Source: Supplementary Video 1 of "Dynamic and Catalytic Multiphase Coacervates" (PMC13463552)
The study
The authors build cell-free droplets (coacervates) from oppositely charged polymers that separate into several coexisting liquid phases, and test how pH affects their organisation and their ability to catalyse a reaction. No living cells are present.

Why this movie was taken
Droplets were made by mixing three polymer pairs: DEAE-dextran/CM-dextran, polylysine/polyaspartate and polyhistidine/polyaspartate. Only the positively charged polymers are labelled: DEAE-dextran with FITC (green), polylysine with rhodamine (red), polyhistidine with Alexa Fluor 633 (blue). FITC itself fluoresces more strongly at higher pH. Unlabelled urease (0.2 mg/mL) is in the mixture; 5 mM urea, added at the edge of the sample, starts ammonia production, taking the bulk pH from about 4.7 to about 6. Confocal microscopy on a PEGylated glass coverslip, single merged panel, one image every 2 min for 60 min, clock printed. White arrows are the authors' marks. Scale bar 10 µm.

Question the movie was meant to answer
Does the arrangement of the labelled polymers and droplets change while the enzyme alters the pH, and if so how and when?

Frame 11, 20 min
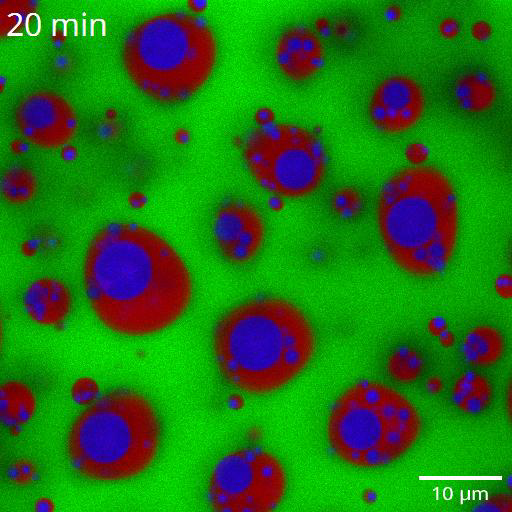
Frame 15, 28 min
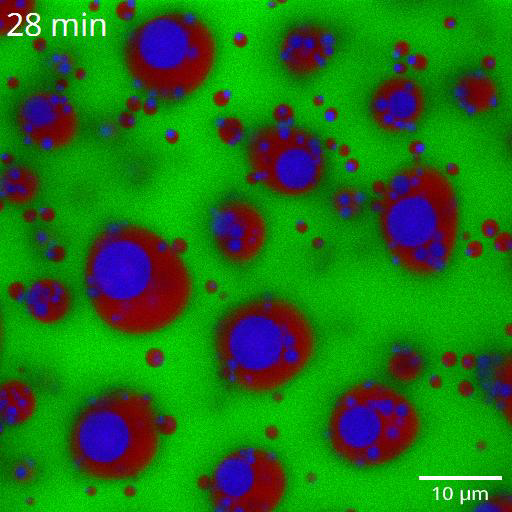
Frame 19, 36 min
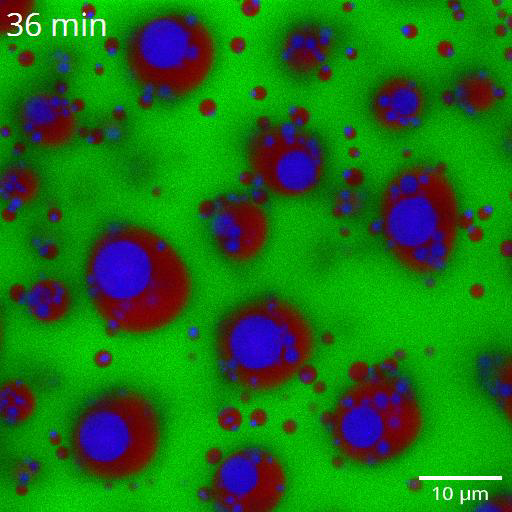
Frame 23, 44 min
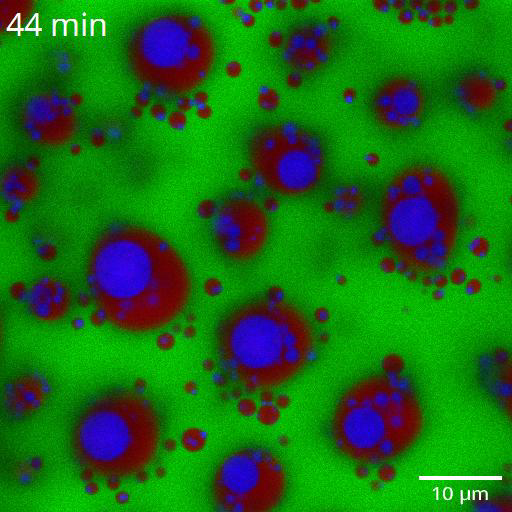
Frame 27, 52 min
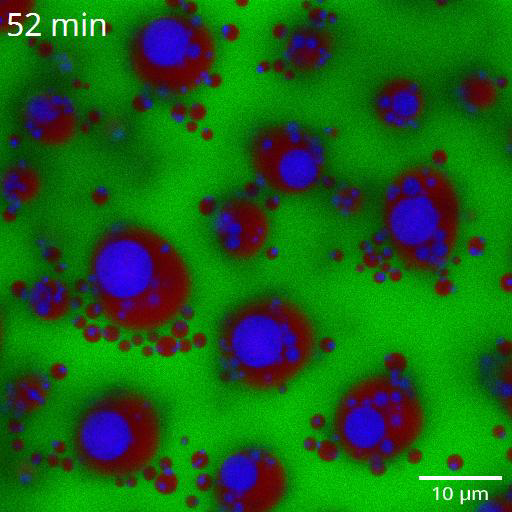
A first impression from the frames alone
The small-droplet drift appears to reverse direction around 38-44 min. Seen, assuming identity across 2 min steps: a conspicuous small droplet below the large left-hand one moves rightward from about 36 to 42 min, then leftward from about 44 min. A second, in the gap left of the lower-right droplet, moves rightward from about 32 to 38 min and leftward from 40 min on. The notes describe one shared drift and did not note a reversal. Inference: a reversal would argue against steady sedimentation down a fixed slope or a fixed instrument drift, and would favour a changing flow or a chemical gradient that flips or decays as urea spreads and is consumed.

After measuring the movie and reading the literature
Two small droplets seem to turn back
In a sample of synthetic droplets made less acidic by an enzyme, two hand-followed small droplets drift right, slow and then drift left while the large droplets stay put; why they turn is untested, and other small droplets nearby do not share one turn.

The tests that would decide the cause (inert beads, a no-urea control, a sealed chamber, faster imaging) cannot be run on this movie, and no automatic track passes through either claimed turn. What follows is therefore limited.

After about 12 min, large red-and-blue droplets sit still in a green DEAE-dextran-rich phase with many small loose droplets. The reader named two small droplets that turn. Followed by hand, 2 of 2 do. A moves right by 34, 27 and 11 px per 2 min, then left by 10 to 22 px, turning at about 42 min. B moves right by 13 and 14 px, stalls at 36-38 min, then goes left and later also down. Their sizes stay similar. Automatic linking finds real motion (35 mobile tracks against 2.5 in scrambled frames), and its moving steps shift from 13 of 18 rightward at 38-42 min to 7 of 49 at 44-50 min; backward linking gives 10 of 16 and 10 of 54. These steps repeat the same droplets. The bias fades after 50 min.

Several measurements go against a common reversal. No shared displacement vector exists before frame 22. Before 38 min too few droplets can be linked. A neighbouring cluster already moves left at 38 min, and one track turns the opposite way. Others go left or down while A or B goes right. Image correlation confirms two of A's rightward steps and one of B's leftward steps, but not the other turning steps, and disagrees with A at 40-44 min.

The large cores creep by under about 0.5 px per step in one direction, so stage drift is not the cause. A weak, uneven, changing flow is the likeliest cause at about 50%, but this is inferred: urea was added at the edge of the coacervate solution. Brownian wandering with crowding, identity swaps and a changing chemical gradient all remain possible.

None of 5 other movies tests it; three have mostly stationary small features and none lacks urea in this condition. The source text, Figure 4 and Supplementary Figs 21-24 do not report the drift, and the stills skip 32-58 min; Supplementary Fig. 20 and Figs 5-6 were not opened. No literature paper was opened in full. The nearest abstract, PMC5321755, already describes reaction-driven convection carrying particles. What is left is a local turn in two hand-followed droplets, of unknown cause and low interest.

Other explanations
1. Brownian wandering with crowding and sticking, about 25%. For: a ~2 µm droplet in a water-like liquid would diffuse several µm in 2 min (standard theory); directions vary between places. Against: A has one sign change in 8 steps and B one in 11, with smooth slowing; but hand linking favours smooth paths. The viscosity of the green phase was not measured.
2. Identity swaps in A and B, about 15%. For: many similar droplets, 2 min steps, no automatic track through a turn, and A-window maxima that disagree at 40-44 min. Against: near-constant size, and A's two rightward steps are found without seeding.
3. Chemical-gradient motion with a gradient that flips or decays, about 10%. For: pH changes and urea enters from an edge. Against: turning times and directions differ between nearby places; no gradient was measured; not separable from flow here.
4. Stage drift: excluded as the cause by the large cores.
5. Steady sliding down a fixed slope: disfavoured if A and B are each one droplet, but obstacles could deflect paths.

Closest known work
No literature paper was opened in full besides the source; the following were seen only as abstracts, so novelty is weakly tested.
Nearest: PMC5321755, catalytic pumps in which reagents from a gel reservoir react and density gradients drive convection that carries particles until reagents are consumed. Same: reaction-linked, time-limited transport. Differs: designed chamber; no reversal in the visible abstract.
PMC11924236: solute density alone can drive flow (theory and simulation).
PMC12195106, PMC12388833: theory in which droplet diffusiophoresis reverses with pore confinement, not with time.
PMC13307370: directional coacervate motion under D2O.
Recalled lead only, not found or opened: a PNAS 2016 report of flow reversal in enzyme micropumps, including urease.
Left as new: at most an instance in this mixture, for two hand-followed droplets, of unknown cause.

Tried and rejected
A field-wide displacement histogram found no shared fast vector. The first detector missed faint and double-capped droplets and was replaced. A hand-track script crashed and a brute-force correlation returned nothing; both were redone. Correlation in other windows gave mostly edge maxima or near-zero peaks and was not used for or against. Forward and backward linking disagree on some late tracks, e.g. frames 25-28 at lower left and 23-26 below the top droplet; those were not used for the claim.

